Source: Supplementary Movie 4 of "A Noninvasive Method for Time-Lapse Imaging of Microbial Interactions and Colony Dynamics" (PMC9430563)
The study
The authors present BacLive, which images living bacterial colonies by confocal microscopy from below, through the agar, in a closed glass-bottomed dish, with an ImageJ macro that crops the stacks to follow the moving agar surface.

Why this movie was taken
It is an example of following two subpopulations in one Bacillus subtilis NCIB3610 biofilm on MSgg medium at 28 °C. The field is the colony's leading edge. The strain carries PtasA-mCherry (tasA: extracellular matrix protein) and PmotA-YFP (motA: flagellar motor rotation). This is a 3D Imaris rendering, not raw fluorescence: each spot marks detected fluorescent bacteria, red for tasA and yellow for motA expression. Cells expressing neither are not shown. The viewpoint and printed scale bar change (25 µm in the first frame, 20 µm in the last). The printed clock runs from 2:30 to 23:00 (h:min); its zero point is not stated. Which box face is the agar side is not labelled.

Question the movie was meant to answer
When and where does each reporter appear at the colony edge, and how are the two distributed in 3D over time?

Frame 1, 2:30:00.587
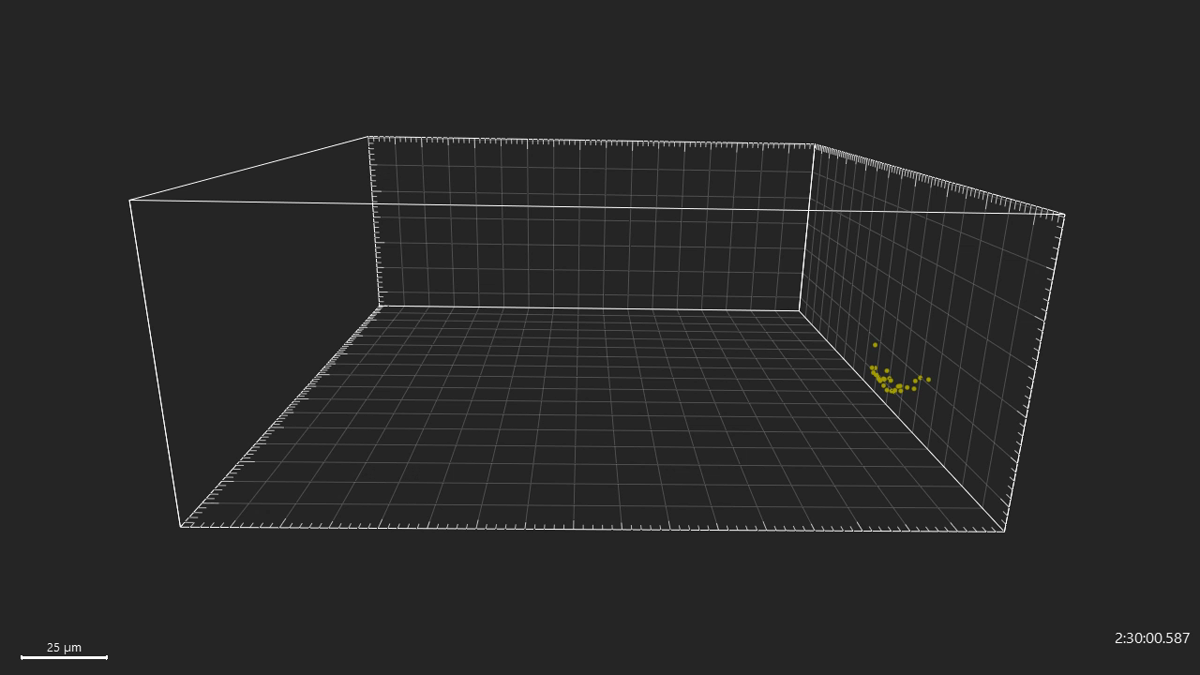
A *Bacillus subtilis* biofilm is a clonal community whose genetically identical cells divide labour. Motile cells build flagella, whose rotation is powered by MotA and MotB, the stator proteins that let protons through to drive the motor. Matrix producers secrete TasA, which forms fibres that, with exopolysaccharide, bind cells together. From other work, SinR represses the tasA operon until SinI antagonises it, typically after Spo0A activation; SlrR with SinR then shuts down motility genes, so individual cells tend to favour one programme or the other. MSgg medium promotes biofilm formation. PmotA-YFP and PtasA-mCherry report promoter activity, not swimming or matrix itself, and the movie asks when and where each programme appears as the colony edge advances.

At 2:30 on the clock, motility-gene expression is the only programme detected: about two dozen motA-positive cells form a small, loose arc at the entry side of the volume, all of them at least about 4-16 µm above its floor. No tasA-expressing cell is detected. The colony front has probably only just entered the field, with motA-positive cells among the first arrivals. The empty volume may still lie ahead of the colony, but it could also hold cells expressing neither reporter or too dim to detect, since those are not drawn.

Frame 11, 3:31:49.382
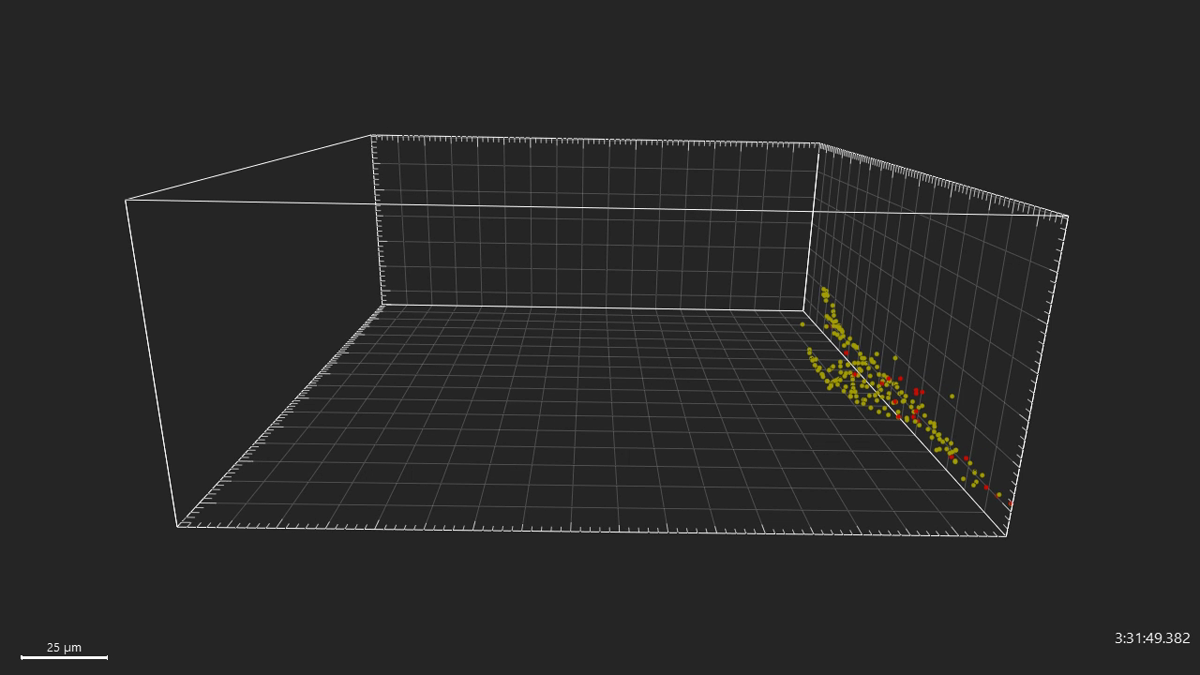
The colony edge is advancing into the field, still led by cells expressing motility genes, and the first matrix-gene expression now appears among them. The motA-positive cells rise from about two dozen to roughly 150 and spread from a small arc into a band along most of the entry side, whose margin moves inward by up to about 20 µm. A sixfold rise in an hour needs more than two and a half doublings, probably too fast for division alone on MSgg at 28 °C, so most of these cells were probably carried or pushed in from behind, or became bright enough to detect. This supports the earlier reading that the front had just entered.

A single tasA-expressing cell is detected around 3:00, and about fifteen by 3:31. They are scattered through the band and mostly behind its motA-positive inner margin. They may have switched programme here or arrived already expressing tasA; without lineages the movie cannot tell. Because mCherry must mature before it fluoresces, the promoter probably turned on earlier.

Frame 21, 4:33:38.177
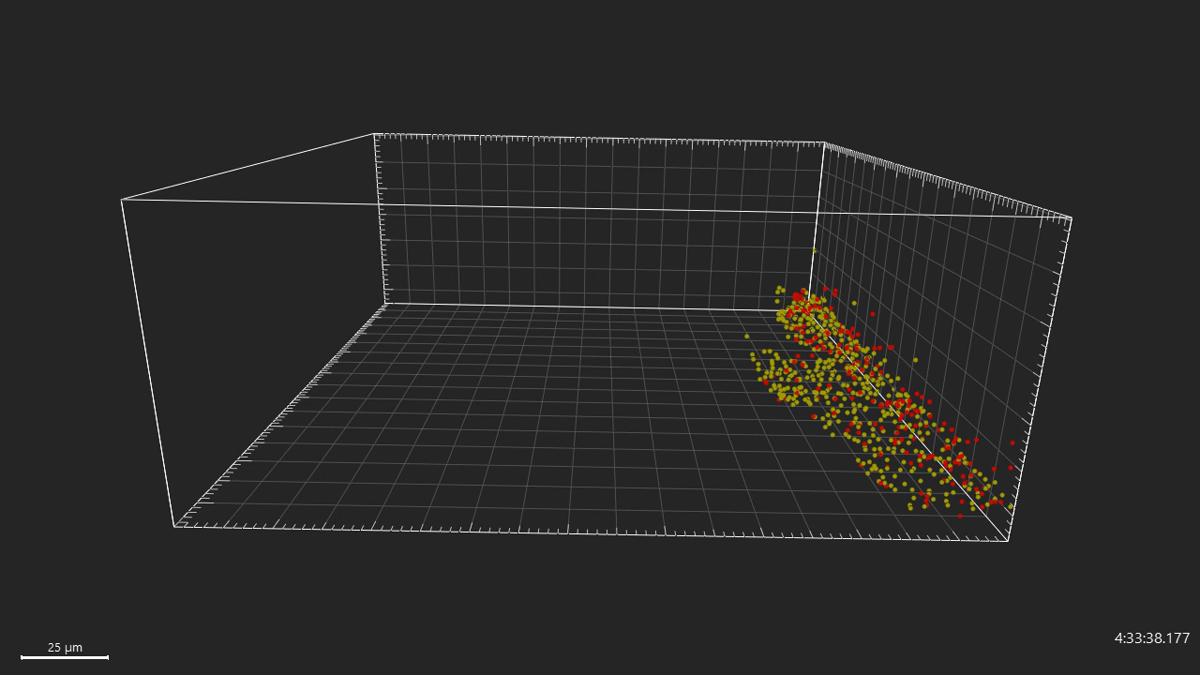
Matrix-gene expression is now spreading through the arriving colony edge faster than motility-gene expression, so the edge is becoming a mixed community. The tasA-positive cells rise from about fifteen to roughly 150, while motA-positive cells rise about two and a half fold and remain the majority. The front advances roughly 20 µm and now spans the entry side. Both populations jump near 4:00 and again by 4:33; the rendered positions are held between these updates, so the apparent pauses are not biological.

The tasA-positive cells are most frequent along the rear or upper side of the band (this view cannot fully separate depth from height), and motA-positive cells still dominate the advancing margin. Older, more crowded cells behind the front have probably had more time to activate Spo0A and relieve SinR repression. Slow mCherry maturation, or inflow of cells already expressing tasA, could give the same lag. Scattered tasA-positive cells close to the margin show that the separation is only partial.

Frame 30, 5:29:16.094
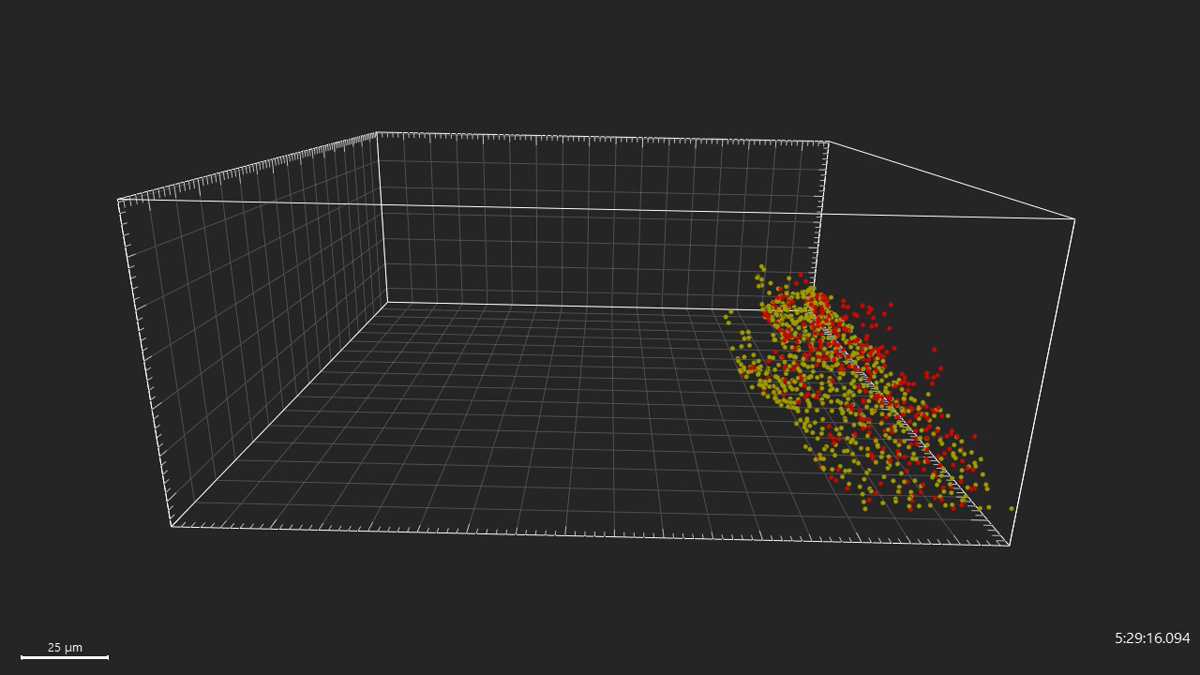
The colony edge is both advancing and thickening, and the added height at its rear holds mostly cells expressing the matrix programme. In one update between about 4:58 and 5:11, motA-positive cells rise by about a third and tasA-positive cells by more than half, while the margin gains about 5-10 µm, more at the far end. MotA expression still dominates that low leading margin.

Height and depth can now be partly separated: tasA-positive cells project beyond the floor's entry-side edge, so they must sit above the floor, the highest at least 20-25 µm up. The detected community is therefore a wedge, thin in front and thicker behind. If the floor is the agar side, as this taper suggests, tasA expression is enriched toward the upper part of the colony.

Crowding or local nutrient and oxygen conditions may favour Spo0A activation there, but the upper cells may simply be older arrivals. A few motA-positive cells are also elevated, so layering remains incomplete.

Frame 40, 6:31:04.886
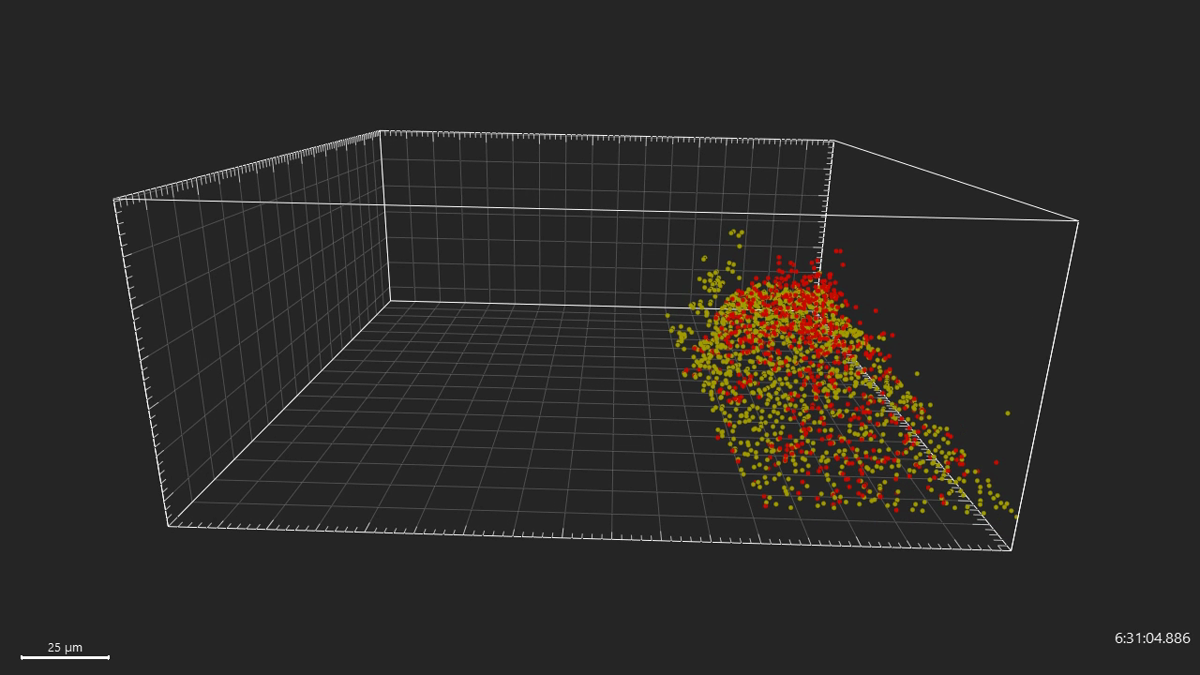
The colony edge keeps advancing and filling in, and matrix-gene expression is becoming concentrated in part of it rather than uniformly along it. In three steps, the motA-led margin moves inward by roughly 15-20 µm. Both populations grow, although tasA-positive cells stop increasing in the last step. They now form a dense, raised cluster at the far end of the band, while the nearer stretch stays sparser and mixed.

That thicker region may hold older or more crowded cells, where Spo0A activation and SinR antagonism are more likely, or clonal descendants of early tasA-expressing cells, since the matrix state can be inherited over generations. The oblique view also compresses the far end, exaggerating its density.

The earlier picture of a tasA-rich upper layer needs softening: some of the highest detected cells, above the far end's leading side, are motA-positive, and by 6:31 fewer tasA-positive cells stand above the middle of the rear edge. Cells may have moved out of the volume, dimmed or been missed by spot detection; this does not show that they switched programme.

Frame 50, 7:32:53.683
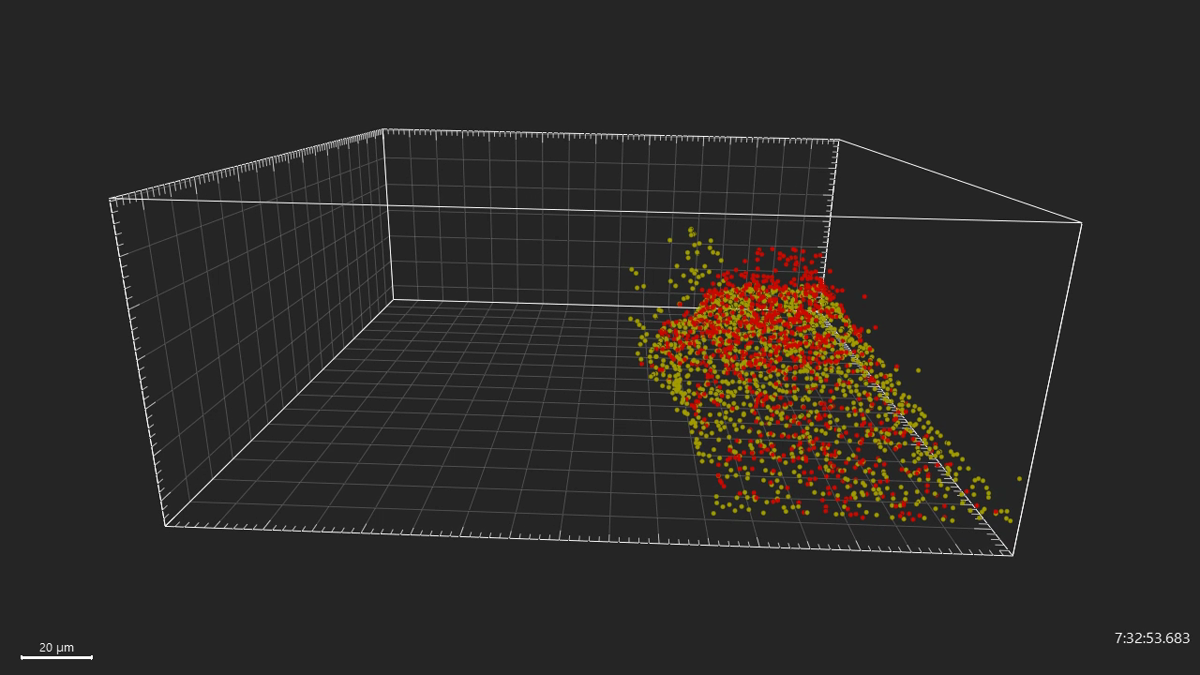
The colony edge advances as a mixed community: motA expression still leads, but tasA-expressing cells now follow close behind. The margin gains roughly 10-15 µm in two updates, one by about 7:02 and one by 7:33. *B. subtilis* swarms are known to spread at millimetres per hour, so growth and pushing from behind probably drive this advance, perhaps helped by osmotic swelling of secreted exopolysaccharide. MotA promoter activity at the front need not mean that cells swim there.

Both populations grow, and the tasA-positive cluster at the far end becomes denser, spreads toward the margin and caps that end. New promoter activation, division of tasA-expressing cells and inflow could all contribute. A loose, raised group of motA-positive cells stays just ahead of this cluster as the front moves, so it is probably a persistent edge population.

A strict front-to-rear sequence now looks too simple: many motA-positive cells also line the entry side, so age alone cannot explain which programme a cell expresses.

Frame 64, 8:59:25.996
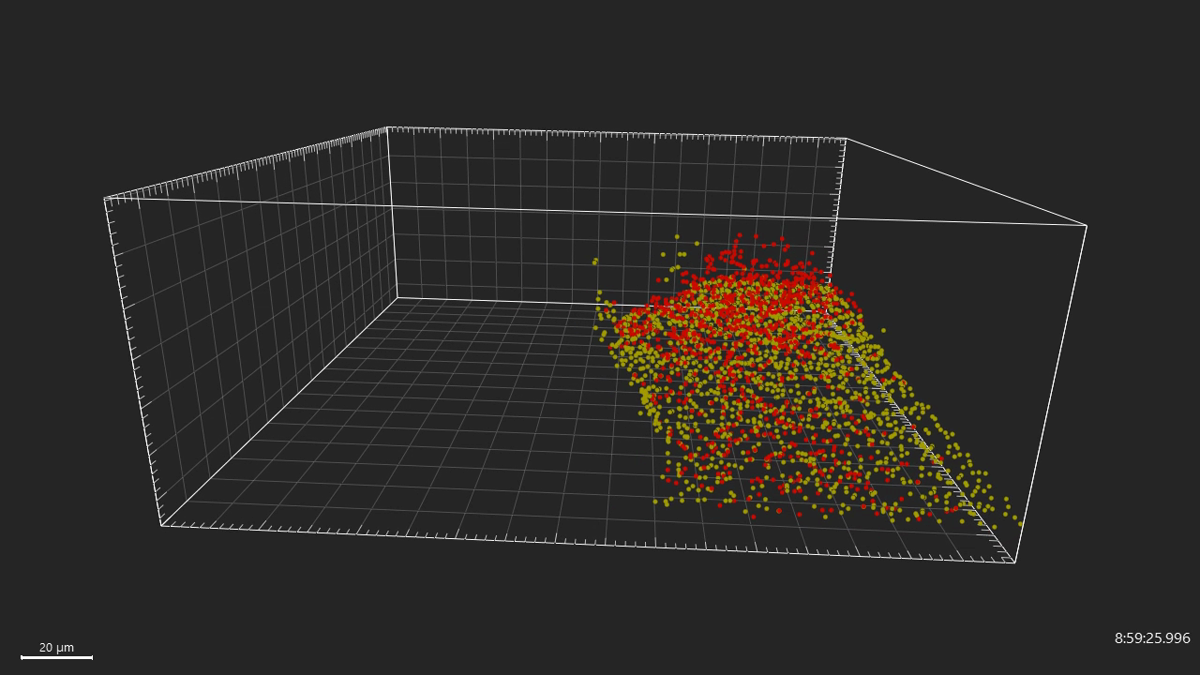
The colony edge keeps creeping inward at a steady pace, and matrix-gene expression has nearly caught up with the front at the far end. The margin gains roughly 10-15 µm in two similar updates, one by about 8:04 and one by 8:35, as expected for expansion driven by growth and pushing. TasA-positive cells now reach almost to the far leading tip and cap more of the raised region, while motA-positive cells still form most of the lower, nearer margin.

The high motA-positive group shrinks from about two dozen cells to about ten, mostly in the second update, as tasA-positive cells appear at similar height just behind it. My earlier reading of it as a persistent edge population therefore looks too strong. Programme switching, displacement or missed detection could each explain this.

Along the entry side, motA-positive cells increasingly predominate, with tasA-positive cells mostly further in. Continued inflow of motA-expressing cells, or forward transport of tasA-expressing ones, would both fit; neither supports a simple age gradient.

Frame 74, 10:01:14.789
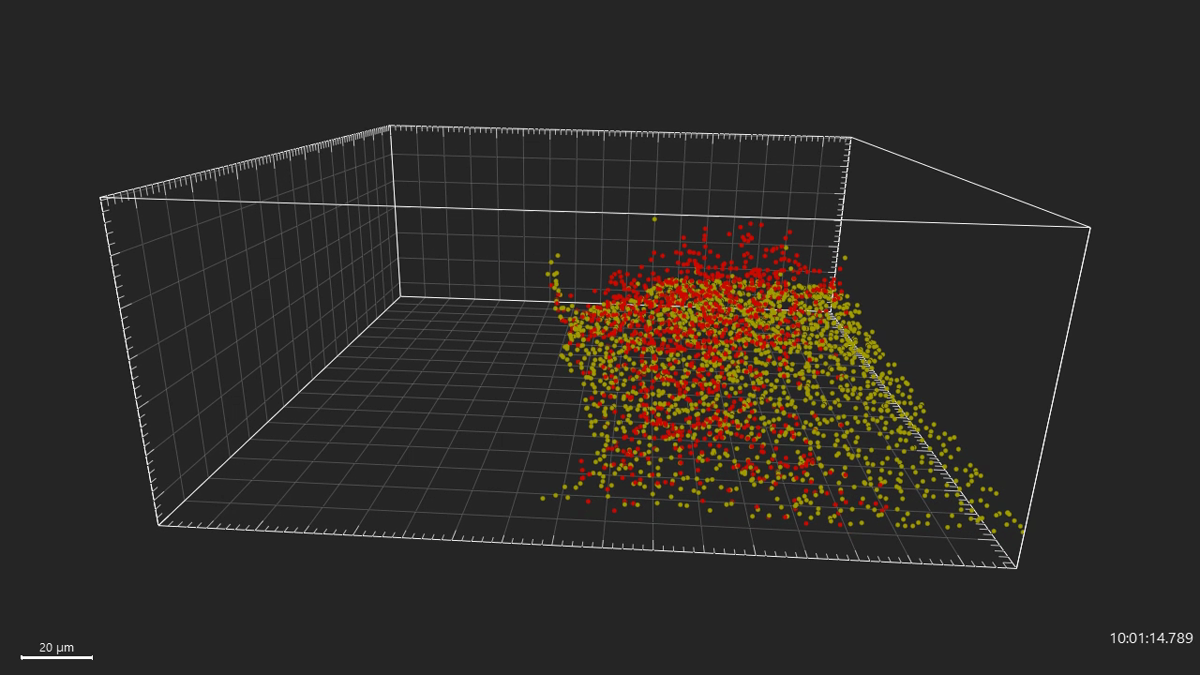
The colony edge is now organised as zones that advance together: a thin motA-led margin, a mixed belt rich in tasA-expressing cells, and a mostly motA-expressing region along the entry side. Over three updates, by about 9:06, 9:30 and 10:01, the margin gains roughly 15-20 µm. The tasA-rich belt moves inward by a similar distance, and its rear limit moves too, by about 15 µm, widening the motA-dominated zone behind it. The arrangement of tasA-positive cells shifts forward by roughly 3 µm at each update, so forward transport of cells already expressing tasA, pushed by growth, probably carries much of the belt. It falls short of the rear limit's own movement, so tasA loss at the rear, or fresh expression in front, may contribute. MotA-positive cells behind the belt could be flowing in or simply left behind; their motion cannot yet be told.

At the raised far end, tasA-positive cells cap a broader area, while the high motA-positive group dwindles to about one cell by 10:01. A short column of motA-positive cells remains at the far leading tip. The upper-layer tasA enrichment thus strengthens again locally, but many motA-positive cells still lie beneath and within the belt.

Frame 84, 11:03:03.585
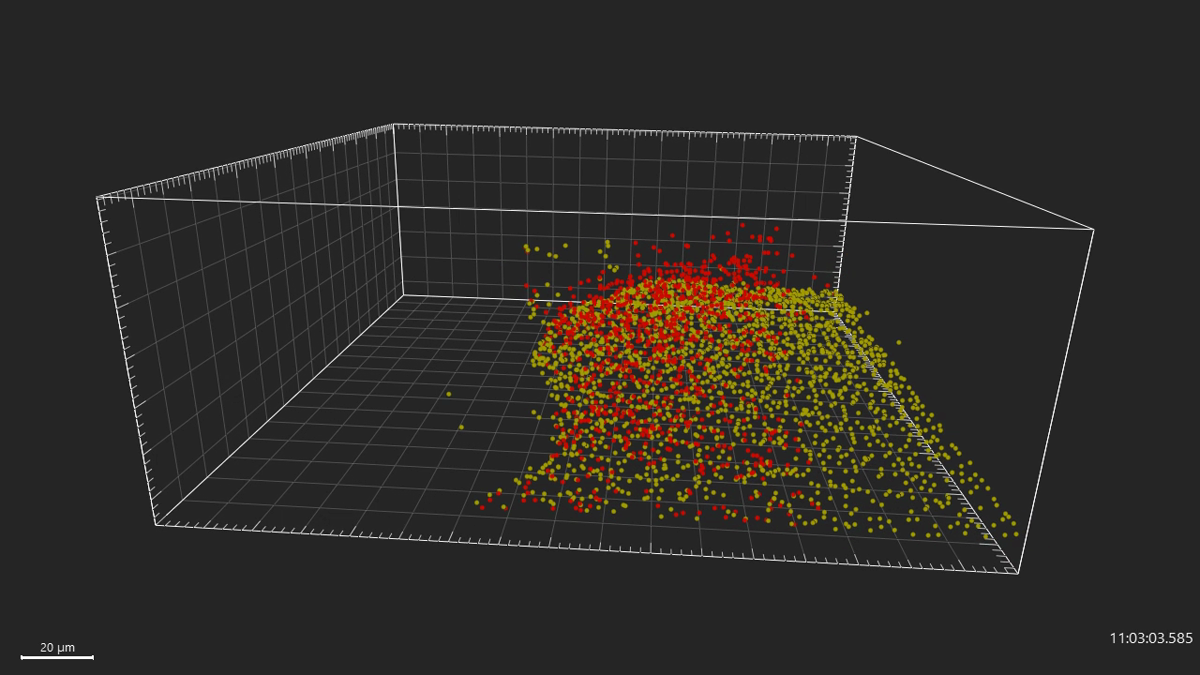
The tasA-expressing belt keeps travelling inward with the colony edge, while motA-expressing cells occupy the region behind it. In two updates, by about 10:32 and 11:03, the margin gains roughly 10-15 µm, most at the near end. The belt's rear limit shifts too: at the far entry-side corner, mixed at 10:01, almost only motA-positive cells remain. TasA-positive numbers change little while motA-positive cells increase, which fits transport of existing tasA-expressing cells better than widespread new activation, although new tasA expression at the front balanced by loss at the rear would look the same in the counts.

The thin motA-led margin is now broken, with tasA-positive cells among the foremost at the near end. The separation of motA and tasA expression by position is therefore only statistical.

By 11:03 about ten motA-positive cells again sit high above the far leading side, ahead of the tasA-rich cap, so the dwindling of that group was not a lasting loss. Two isolated motA-positive cells also appear well ahead of the margin. They could be swimming scouts, but false detections or links through undrawn cells are equally possible from a single time point.

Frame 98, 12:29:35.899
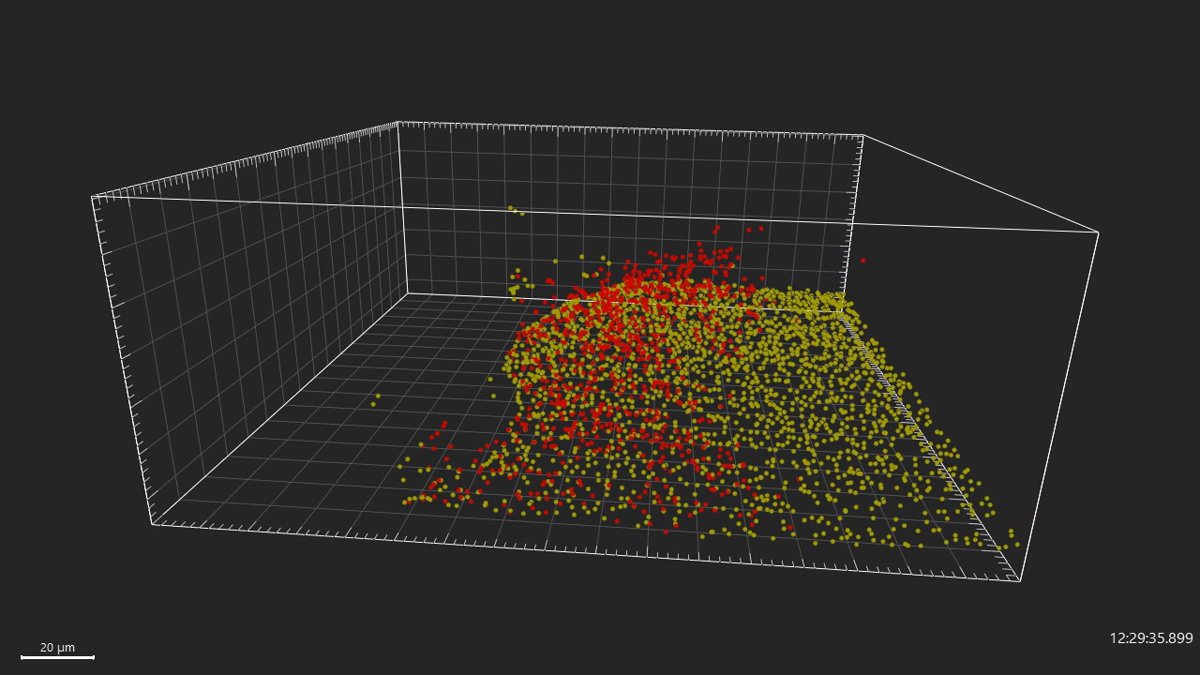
The colony edge is now advancing unevenly: in two updates, by about 11:34 and 12:05, the near end gains roughly 20 µm, the middle about 10 µm and the far end almost nothing. This turns the near end into a sparse, low tongue with tasA-positive cells among its leaders. Pushing by growth probably drives it, with local wetness or surfactin perhaps easing spread there; uniform sample drift would not give unequal gains.

TasA-expressing cells keep moving inward without clearly increasing, and the raised cap shifts forward and thins at its rear. MotA-expressing cells now occupy nearly the whole rear half. The arrangement of tasA-positive cells shifts forward by about 3 µm at each update, while that of the motA-positive cells behind the belt shifts by 1 µm or less. The rear cells are therefore probably being left in place as the belt moves off, more than flowing in behind it.

One or two motA-positive cells stay ahead of the margin at each update, stepping forward only about 10 µm. If they are the same cells, that argues against my swimming-scout idea, since swimmers would scatter within seconds; they more likely ride with undrawn neighbours. The high motA-positive group also persists ahead of the cap.

